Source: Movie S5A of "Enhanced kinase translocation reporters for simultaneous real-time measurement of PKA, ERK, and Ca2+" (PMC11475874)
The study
The authors engineer fluorescent kinase reporters whose distribution between nucleus and cytoplasm is designed to depend on kinase activity, and test them in live cells with activators and inhibitors.

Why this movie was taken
HEK293 cells stably co-express ePKA-KTR1.2/tdTomato, eERK-KTR1.2/emiRFP670 and an ER marker, ER-mTagBFP2. One channel is shown, in red, most likely the PKA reporter; by design, a higher cytoplasm/nucleus ratio means more kinase activity. Compounds are added one after another: EGF (activates ERK signalling), forskolin (Fsk, activates adenylate cyclase and so PKA), VX11e (ERK inhibitor) and H89 (PKA inhibitor), at about 3, 23, 50 and 75 min according to the figure legend; printed labels name those added. Widefield, 20x objective, one frame per minute; clock is h:min:s, 0 to 98 min. No scale bar seen in the frames supplied.

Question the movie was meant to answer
Does the reporter's distribution between nucleus and cytoplasm change after each addition, and if so how and how quickly?

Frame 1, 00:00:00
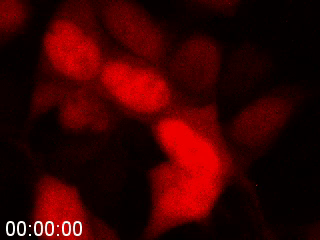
These HEK293 cells carry a kinase translocation reporter, most likely the tdTomato-tagged PKA reporter, which shuttles between nucleus and cytoplasm. In reporters of this kind, phosphorylation typically weakens nuclear import and favours export, while phosphatases reverse this, so the distribution reflects the balance of kinase and phosphatase activity. At rest, PKA's regulatory subunits hold its catalytic subunits inactive. Forskolin should make adenylate cyclase produce cAMP, freeing those subunits to phosphorylate the reporter and send it out of the nucleus; H89 should let it return. EGF and VX11e act on the ERK pathway, so they test whether this reporter ignores a neighbouring kinase.

Before any addition, the reporter is mainly nuclear in the cells that can be read clearly: the two bright cells in the upper cluster have filled oval nuclei surrounded by much dimmer cytoplasm, as expected if basal PKA activity is low. The brightest cell also has an intense elongated nucleus beside fainter cytoplasm, but its signal is near saturation and it merges with bright material below, perhaps an overlapping neighbour. Overall brightness varies widely between cells, probably because they express different amounts of reporter, so each cell's own cytoplasm-to-nucleus contrast is what reports activity. One frame cannot show how stable this baseline is.

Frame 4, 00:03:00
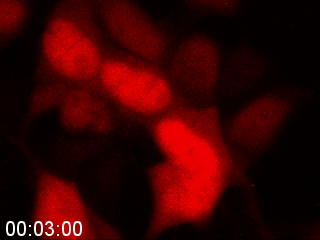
The reporter's distribution holds steady over these three minutes, which gives the baseline the first frame could not. In the two bright cells of the upper cluster, nuclei stay filled and cytoplasm stays dim, with no change beyond frame-to-frame flicker, and the dimmer neighbours show no consistent shift either. A constant distribution does not mean the molecules are still: reporter probably keeps entering and leaving the nucleus at balanced rates, with low PKA activity and phosphatases keeping most of it in the import-favouring, unphosphorylated form. It also suggests that imaging itself is not noticeably activating the pathway.

The brightest cell looks unchanged too, but near saturation its nucleus could hide a small loss. EGF is due about now, yet no treatment label is printed, so this frame is best read as the end of the untreated period and says nothing yet about a response to EGF.

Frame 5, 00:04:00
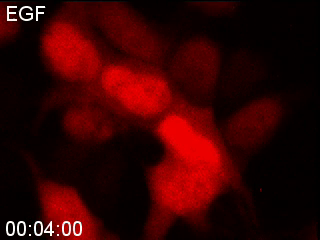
EGF has now been added, but one minute later the reporter is still mainly nuclear in the two bright upper cells, so there is no clear sign of PKA activation. Their nuclei look slightly softer and the surrounding cytoplasm slightly brighter, but the cells also shifted and changed outline in this same minute, so a small redistribution cannot be separated from a change in shape or focus.

The cells' abrupt rearrangement is the real event. The brightest nucleus now ends in a clear edge against a rounder, more evenly filled body below, which strengthens the idea of an overlapping neighbour, though it could still be that cell's own cytoplasm. HEK293 cells attach weakly, so fluid flow during the addition probably displaced them. EGF can also remodel actin within minutes in other cells, and may contribute; without a vehicle control, this frame cannot tell the two apart.

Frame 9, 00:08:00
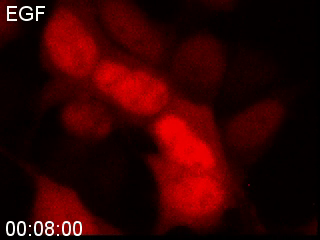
About four minutes after EGF is first labelled, ERK is already active while this reporter is still mainly nuclear, so PKA shows no clear activation. The companion movie of what are clearly the same cells, carrying the ERK reporter, shows that reporter already leaving: the upper-left cell's nucleus-to-cytoplasm ratio there falls from about 3.1 at 3 min to 1.2 at 8 min. Here the same nucleus falls only from about 2.4 to 1.9, and the central nucleus dims by less than a tenth. The small upper-left loss could be the first export or flattening of the cell. So far this reporter is largely ignoring an ERK response that is already strong.

The clearest change is in the cell below the brightest nucleus. Its even signal resolves, mostly by 6 min, into a rounded nucleus with a small dark spot, probably a nucleolus, and a dimmer cytoplasmic band separates it from the nucleus above. This supports an overlapping neighbour. Because its outline also spread and became angular, it probably flattened again after the disturbance, leaving less cytoplasm above and below the nucleus; some reporter import could contribute, but that is opposite to PKA activation. The brightest nucleus now shows faint internal detail, so it is less saturated, which flattening, focus, bleaching or a small reporter loss could explain.

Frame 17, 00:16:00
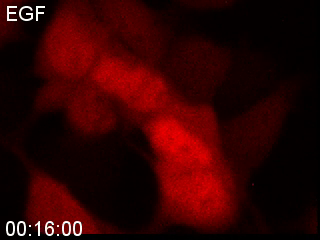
Reporter is now leaving the nucleus in several cells, about 12 minutes after EGF and before any forskolin. In the upper-left cell the nucleus dims steadily from about 6 min and the cytoplasm beside it brightens to about 10 min, so the nucleus-to-cytoplasm ratio falls to about 1.3. The central nucleus follows more slowly, to about 1.9, and the dimmer cells to the right lose contrast too. The brightest nucleus loses little, although its saturated start could hide some loss.

Bleaching would dim both compartments, so it cannot explain the brighter cytoplasm. Focus drift could blur nuclei, but a nucleolus-like spot in the brightest nucleus and some cell edges stayed distinct to 15 min; further spreading may contribute. Export outpacing import, through increased phosphorylation, is therefore likely.

This is not the ERK-reporter movie: in its companion, the ERK reporter in the upper-left, central and brightest cells has already gone past even, leaving nuclei at about 0.6 to 0.7 of their cytoplasm. The shift here is later, smaller and more uneven. EGF may raise PKA activity, as it does alongside ERK in HeLa cells [PMC5247693], or ERK may modify this reporter directly; these frames cannot separate the two.

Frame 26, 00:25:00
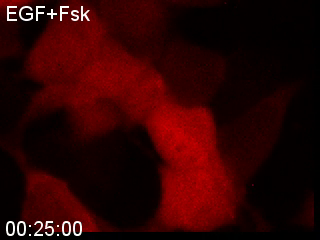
Forskolin tips the reporter's balance sharply toward export. After EGF the loss slowed and nearly levelled by about 20 min, leaving the central and brightest nuclei clearly above their cytoplasm (ratios about 1.5 and 1.8 at 22 min). By 24 min, the first labelled forskolin frame, both have dimmed; by 25 min the upper-left cell and the brightest cell's lower neighbour are even, while the central and brightest nuclei remain slightly brighter (about 1.2). The cells also move during the addition, but a nucleolus-like spot and crisp cell edges persist, so blur alone cannot explain this.

Forskolin probably raises cAMP, freeing PKA's catalytic subunits to phosphorylate the reporter. Because catalytic subunits are thought to enter nuclei slowly in many other cells, a start within one or two minutes suggests that PKA already in the nucleus acts, or that shuttling reporter is phosphorylated in the cytoplasm and kept out.

ERK is unlikely to be the driver: in the same cells the ERK reporter starts moving the other way, back toward the nucleus, as forskolin arrives. In HeLa cells forskolin added after EGF likewise raises PKA activity further while reversing ERK activity [PMC5247693].

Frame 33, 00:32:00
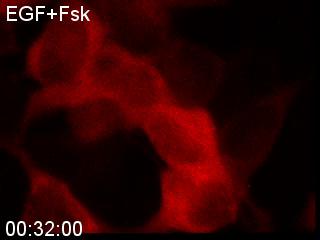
Forskolin now drives the reporter past an even spread into clear nuclear depletion, so phosphorylation probably keeps export ahead of import. The upper-left nucleus and that of the brightest cell's lower neighbour darken first, both visibly by 26 to 27 min, perhaps because these two had the least contrast left after EGF. The brightest and central nuclei, which started higher, fall below their cytoplasm at about 27 to 28 min and are clearly dark by 29 to 30. Change slows by 31 to 32 min, suggesting an approach to a new balance.

Neither bleaching nor blur would leave dark nuclei sharply outlined by brighter cytoplasm. The nucleolus-like spot in the brightest nucleus fades as the surrounding nucleoplasm empties, and two separate dark nuclei confirm the overlapping neighbour. Widefield light from cytoplasm above and below means true depletion is probably deeper.

The several-minute course fits sustained cAMP signalling, with nuclear export and perhaps slower catalytic-subunit entry setting the pace. The small lower neighbour of the central cell has lost most of its nuclear excess but shows no clear inversion, perhaps because it lies out of focus.

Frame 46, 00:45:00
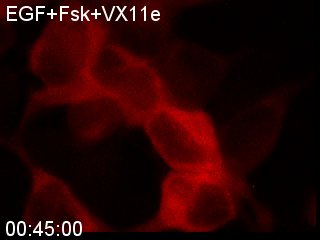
Forskolin keeps the reporter's balance toward export, and the nuclei empty further before levelling off. In the brightest cell the nucleus falls from about 0.66 of its cytoplasm at 32 min to about 0.49 by 40 min, and in its lower neighbour from about 0.43 to 0.30; both then change little. This slow tail follows the faster loss seen earlier, as expected if import and export are nearing a new balance while cAMP production outpaces its breakdown by phosphodiesterases. The upper-left nucleus is now clearly dimmer than its bright cytoplasmic rim. The small lower neighbour of the central cell also has a darker interior inside a brighter rim, so it probably responded too.

Export deepens here even as ERK activity falls: in the companion movie the ERK reporter drifts back into the same nuclei between 24 and 43 min, before any inhibitor. That points away from ERK as the kinase holding this reporter out.

VX11e is first labelled at 44 min, earlier than the legend's 50. The nuclei have not refilled, but one to two minutes is too short to judge. The cells' slight shift at this point, sharpening the boundary between the brightest pair, probably reflects the addition.

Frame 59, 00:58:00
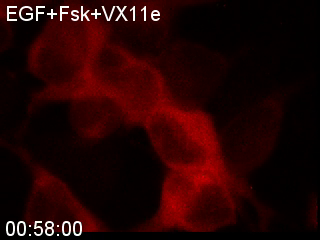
The reporter stays exported through about 14 minutes of the ERK inhibitor, so ongoing ERK activity is probably not what keeps these nuclei depleted. The brightest cell and its lower neighbour hold dark nuclei, at about 0.55 and 0.30 of their cytoplasm, and the central and upper-left cells show no sustained refilling. The cytoplasm dims slightly, but the nuclei do not brighten in return, so bleaching or small focus and shape changes explain this better than import.

VX11e does work in these cells: in the companion movie the ERK reporter refills the same nuclei over this interval, with the upper-left nucleus going from about 1.4 to 2.6 times its cytoplasm between 43 and 58 min. One reporter returning while the other stays out argues strongly that this one is not following ERK now, and that light from the ERK reporter is not leaking noticeably into this channel. Forskolin-driven cAMP probably keeps PKA phosphorylating the reporter faster than phosphatases reverse it.

The earlier EGF response remains unexplained, because strong PKA activity could mask any small ERK contribution. H89 should test whether PKA maintains the export.

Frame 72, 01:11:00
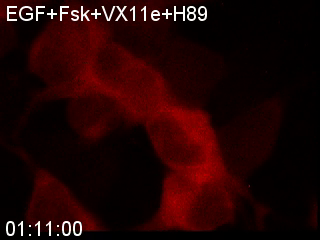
H89 appears to be starting to reverse the reporter's export. Until 68 min the brightest cell and its lower neighbour keep dark nuclei, so depletion has lasted about 24 minutes in VX11e, further weakening the case that ERK maintains it. H89 is labelled by 69 min, ahead of the legend's 75. By 71 min both nuclei are somewhat brighter against dimmer cytoplasm, rising from about 0.53 to 0.66 and from 0.32 to 0.39 of the cytoplasmic level, and the upper-left, central and lower-left cells look more evenly filled.

H89 competes with ATP at PKA's catalytic site, so even with cAMP probably still high, phosphorylation should fall. Phosphatases would then gain the upper hand and import would begin refilling nuclei. Bleaching cannot brighten nuclei, and the cells' outer edges stay about as sharp as before, so general defocus is unlikely to explain it, although shape change could account for part of this small, early shift. H89 probably also inhibits other kinases in cells, including ROCK [PMC6391403], which could alter cell shape. Continued refilling beyond an even spread would make import much more convincing.

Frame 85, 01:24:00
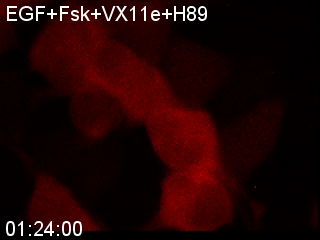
H89 lets the reporter's export unwind further, so active PKA, or another H89-sensitive kinase, was probably holding it out of the nucleus. The brightest cell's nucleus fills gradually from 71 to 84 min while the cytoplasm beside it dims, reaching about 0.9 of the cytoplasmic level. Its lower neighbour lags, with a nucleus still clearly darker at 84 min, at just under 0.6. The central and upper-left cells already look closer to even.

Return is slower than export. Forskolin evened the compartments within about one to three minutes here, though from a start already part-shifted after EGF; in a companion movie of other cells given forskolin first it took about seven. The return takes about 15 minutes in the brightest cell and longer in its neighbour. Cyclic AMP probably stays high, so H89 may block PKA only partly; with another PKA translocation reporter, residual forskolin with a phosphodiesterase inhibitor left PKA incompletely inhibited by H89 [PMC7283302].

Bleaching cannot brighten nuclei, and the opposite shifts favour import. Cell rounding contributes, however: in the same cells the ERK reporter also loses some nuclear contrast after H89, modestly in the brightest cell but strongly in the upper-left one, where import is therefore less certain. No depleted nucleus has clearly overtaken its cytoplasm, so recovery is incomplete.

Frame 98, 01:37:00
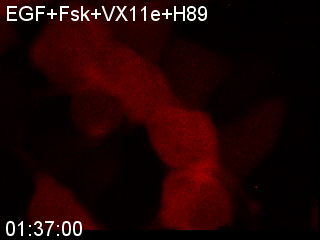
Import keeps refilling the nuclei under H89, but slowly and unevenly, and about 28 minutes after H89 was labelled only the brightest cell has reached a roughly even spread. Its nucleus loses its remaining contrast by about 90 min, and from about 93 min a small dark spot shows within it. This is probably the nucleolus, standing out again as reporter returns to the nucleoplasm around it, the reverse of its fading under forskolin. The lower neighbour still lags: its nucleus levels off from about 90 min at a little over 0.6 of its cytoplasm, about twice its level before H89 but still plainly darker at 97 min.

All cells dim somewhat, probably from bleaching, but that alone would not even out the compartments; rounding of the cells may contribute. No nucleus clearly regains its starting dominance, so residual PKA activity probably persists while forskolin keeps cAMP high, or dephosphorylation and import are slow. The levelling in the lower neighbour fits a new, partly inhibited balance better than a return that is simply unfinished, though thick overlying cytoplasm could also hold its contrast.

Overall, forskolin and H89 shift the reporter in opposite directions while VX11e does not reverse export, favouring PKA control; the weaker EGF response remains unexplained.

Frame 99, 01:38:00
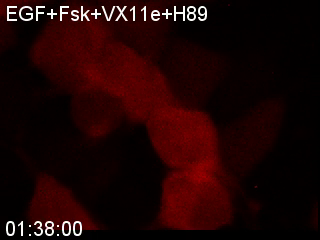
The reporter's distribution does not visibly change in this last minute, as expected when import and export are close to balance or the remaining recovery is too slow to see over one minute. The brightest cell stays almost evenly filled, with its nucleus no brighter than its cytoplasm. The lower neighbour's nucleus is still about a third dimmer than its cytoplasm, and the small cell below the central one still has a dim centre inside a brighter edge, so recovery is uneven between cells. They probably differ in residual PKA activity, phosphatase activity or reporter level, though thickness and focus may contribute. The bright band where the brightest pair meet is probably overlapping cytoplasm rather than concentrated reporter.

The movie ends about 29 minutes after H89 was labelled, before a mainly nuclear state returns. Because VX11e is still present, this sequence alone cannot show whether H89 would suffice. In a companion movie of other cells, where H89 was added before VX11e, depleted nuclei began refilling, also slowly and incompletely, so ERK inhibition does not seem to be required.

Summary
The reporter shuttles between nucleus and cytoplasm in these HEK293 cells. By design, phosphorylation favours export and dephosphorylation favours return. The reporter was mainly nuclear from 0 to 3 min, consistent with low basal kinase activity. EGF, labelled from 4 min, was followed by a partial, uneven loss of nuclear contrast that began at about 6 to 9 min and nearly levelled by about 20 min. Forskolin, labelled from 24 min, evened the compartments by 25 to 27 min and left nuclei clearly darker than cytoplasm by 28 to 30 min, deepening until about 40 min. It probably raised cAMP, freeing PKA's catalytic subunits to phosphorylate the reporter. VX11e, labelled from 44 min, did not reverse export over about 24 minutes, although it returned the ERK reporter to the same nuclei in the companion movie. After H89, labelled from 69 min, nuclei refilled slowly. The brightest cell was nearly even by 84 to 90 min, but its lower neighbour levelled off at a little over 0.6 of its cytoplasm. No nucleus clearly regained dominance by 98 min, so recovery was incomplete.

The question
The movie answers this well for forskolin and partly for the rest. Forskolin acts within one to three minutes, and the brightest nucleus goes from about 1.8 times its cytoplasm at 22 min to about 0.5 by 40 min. VX11e produces no visible reversal between 44 and 68 min. H89 acts more slowly, bringing that nucleus back to about 0.9 in 15 minutes and its neighbour only from 0.3 to 0.6. EGF's effect is partial and less certain, because cells moved and spread. The companion movie of the same cells identifies this as the PKA reporter: there the ERK reporter leaves fully after EGF, begins returning under forskolin and refills nuclei under VX11e. In a third movie of other cells, forskolin alone exports this reporter and H89 without VX11e begins to return it. Vehicle controls are missing, and H89 is not specific to PKA.

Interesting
1. EGF is followed by partial export, later and weaker than the ERK reporter's exit from the same nuclei. EGF may raise PKA activity, as reported in HeLa cells [PMC5247693], or ERK may modify this reporter; leak of light from the ERK reporter is unlikely, because its return under VX11e leaves no trace here. Confidence is moderate in the shift and low in the cause. Giving vehicle, or EGF after VX11e or a PKA inhibitor, and testing a phosphosite-mutant reporter would separate these.

2. Return under H89 takes 15 minutes or more and stops short, whereas forskolin evens the compartments in one to three minutes after EGF, or about seven in cells given forskolin first. Incomplete PKA inhibition, slow dephosphorylation or slow import could limit it, and cell rounding exaggerates some of the recovery. Confidence is high in the asymmetry and low in the cause. Forskolin washout, H89 dose series, phosphatase inhibition and photobleaching of one compartment would help.

3. The two reporters part company in the same cells: forskolin drives this one out while the ERK reporter drifts back before any ERK inhibitor. PKA may restrain the ERK pathway, or the EGF response may simply be adapting. Confidence is high in the divergence and low in the cause. EGF without forskolin over the same time would test this.

4. Neighbouring cells differ: the two nuclei with least contrast left after EGF, the upper-left and the lower neighbour, darken first under forskolin, and the lower neighbour recovers least. PKA, phosphatase or reporter levels may differ. Confidence is moderate, because thickness and overlap distort contrast. Confocal ratios with a nuclear marker, compared with reporter level across many cells, would test this.

